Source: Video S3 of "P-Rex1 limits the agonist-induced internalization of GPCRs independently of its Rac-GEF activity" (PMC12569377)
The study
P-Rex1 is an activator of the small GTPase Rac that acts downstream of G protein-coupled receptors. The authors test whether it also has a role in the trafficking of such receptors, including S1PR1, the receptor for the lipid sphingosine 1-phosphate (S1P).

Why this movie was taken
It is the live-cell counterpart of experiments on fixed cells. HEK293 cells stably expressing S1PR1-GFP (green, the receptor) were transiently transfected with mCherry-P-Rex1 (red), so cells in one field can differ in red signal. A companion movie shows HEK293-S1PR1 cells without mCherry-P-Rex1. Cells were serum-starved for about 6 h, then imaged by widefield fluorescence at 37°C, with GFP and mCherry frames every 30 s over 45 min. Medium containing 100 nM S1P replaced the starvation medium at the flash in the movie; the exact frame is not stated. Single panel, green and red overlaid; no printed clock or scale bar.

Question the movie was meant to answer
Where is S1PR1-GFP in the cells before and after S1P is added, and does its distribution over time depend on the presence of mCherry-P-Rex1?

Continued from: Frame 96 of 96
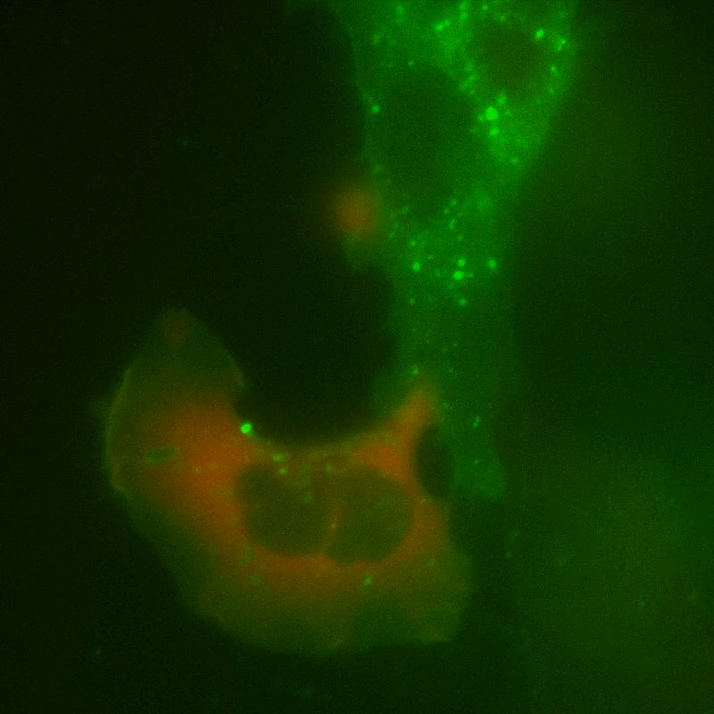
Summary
S1PR1-GFP is a surface receptor that agonist binding normally drives into endosomes; P-Rex1 activates Rac, which builds branched actin. At the start, receptor covered the P-Rex1-negative region, probably two overlapping cells, with few puncta. The mCherry-P-Rex1 cell had dimmer receptor at its margins and in vacuole-like compartments. S1P arrived at the blank frame 5, about 2 min into the movie, and the cells recoiled abruptly within the next minute or so.

In the P-Rex1-negative region, small puncta increased by about 6 min after S1P and were widespread by 10 min. They enlarged and brightened until about 25 min, forming groups beside the upper nucleus and below the presumed lower one, then levelled off. Diffuse receptor remained to the end (about 45 min after S1P). This fits uptake followed by endosomal sorting.

The P-Rex1-expressing cell spread from about 2 min after S1P, then cycled receptor-rich ruffles, as Rac activity could produce. It formed S1PR1-rimmed compartments but kept only sparse small puncta. mCherry-P-Rex1 stayed mainly cytoplasmic.

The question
The movie answers this partly. Before S1P (frames 1–4), S1PR1-GFP lies mainly at the surface without P-Rex1; with P-Rex1 it is dimmer, at margins and in internal compartments. Afterwards, without P-Rex1, it accumulates in endosome-like puncta, with bright ones rising about fourfold while diffuse receptor remains (frames 26, 37, 61 and 96). With mCherry-P-Rex1, it stays diffuse or in margins and ruffles, and bright puncta show no sustained rise (frames 26, 61 and 96). The companion cells without mCherry-P-Rex1 internalise receptor clearly after the same switch.

The contrast fits P-Rex1 limiting agonist-driven internalisation. However, one assessable expressing cell, its lower receptor signal, the recoil and widefield blur leave expression level, faster recycling or cell health as alternatives. It shows association, not dependence.

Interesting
1. S1PR1 rims compartments behind ruffles in the P-Rex1-expressing cell (around frames 45–61 and 88–96), and one rounded, shrank and vanished. P-Rex1 may divert receptor into macropinosomes. I am moderately sure these are macropinosomes, but similar compartments existed before S1P, so S1P need not cause them. Test with fluid-phase dextran, EIPA and GEF-dead P-Rex1.

2. The P-Rex1-expressing cell spreads and ruffles for over 40 min without visible P-Rex1 enrichment at its edge. In another cell type, P-Rex1 expressed alone was also largely cytosolic, and the cells with some at the membrane were the ones that ruffled (PMC4813545), so a small or transient membrane pool may suffice. Spreading could instead be recovery from recoil, and a faint neighbour also spread. The dynamics are clear, their cause is not. Test with TIRF, a Rac biosensor, vehicle addition and Gi or PI3K inhibitors.

3. The P-Rex1-negative region internalises slowly: its bright puncta level off about 25 min after S1P, against roughly 6–8 min in the companion movie, if that was taken at the same 30 s interval. Recoil and thickening, uneven S1P delivery or undetected low P-Rex1 could each delay it. I am fairly sure of the lag but not of its cause, so these neighbours are an imperfect control. Test with many cells per dish, confocal stacks, a surface-receptor label and graded mCherry-P-Rex1 levels.

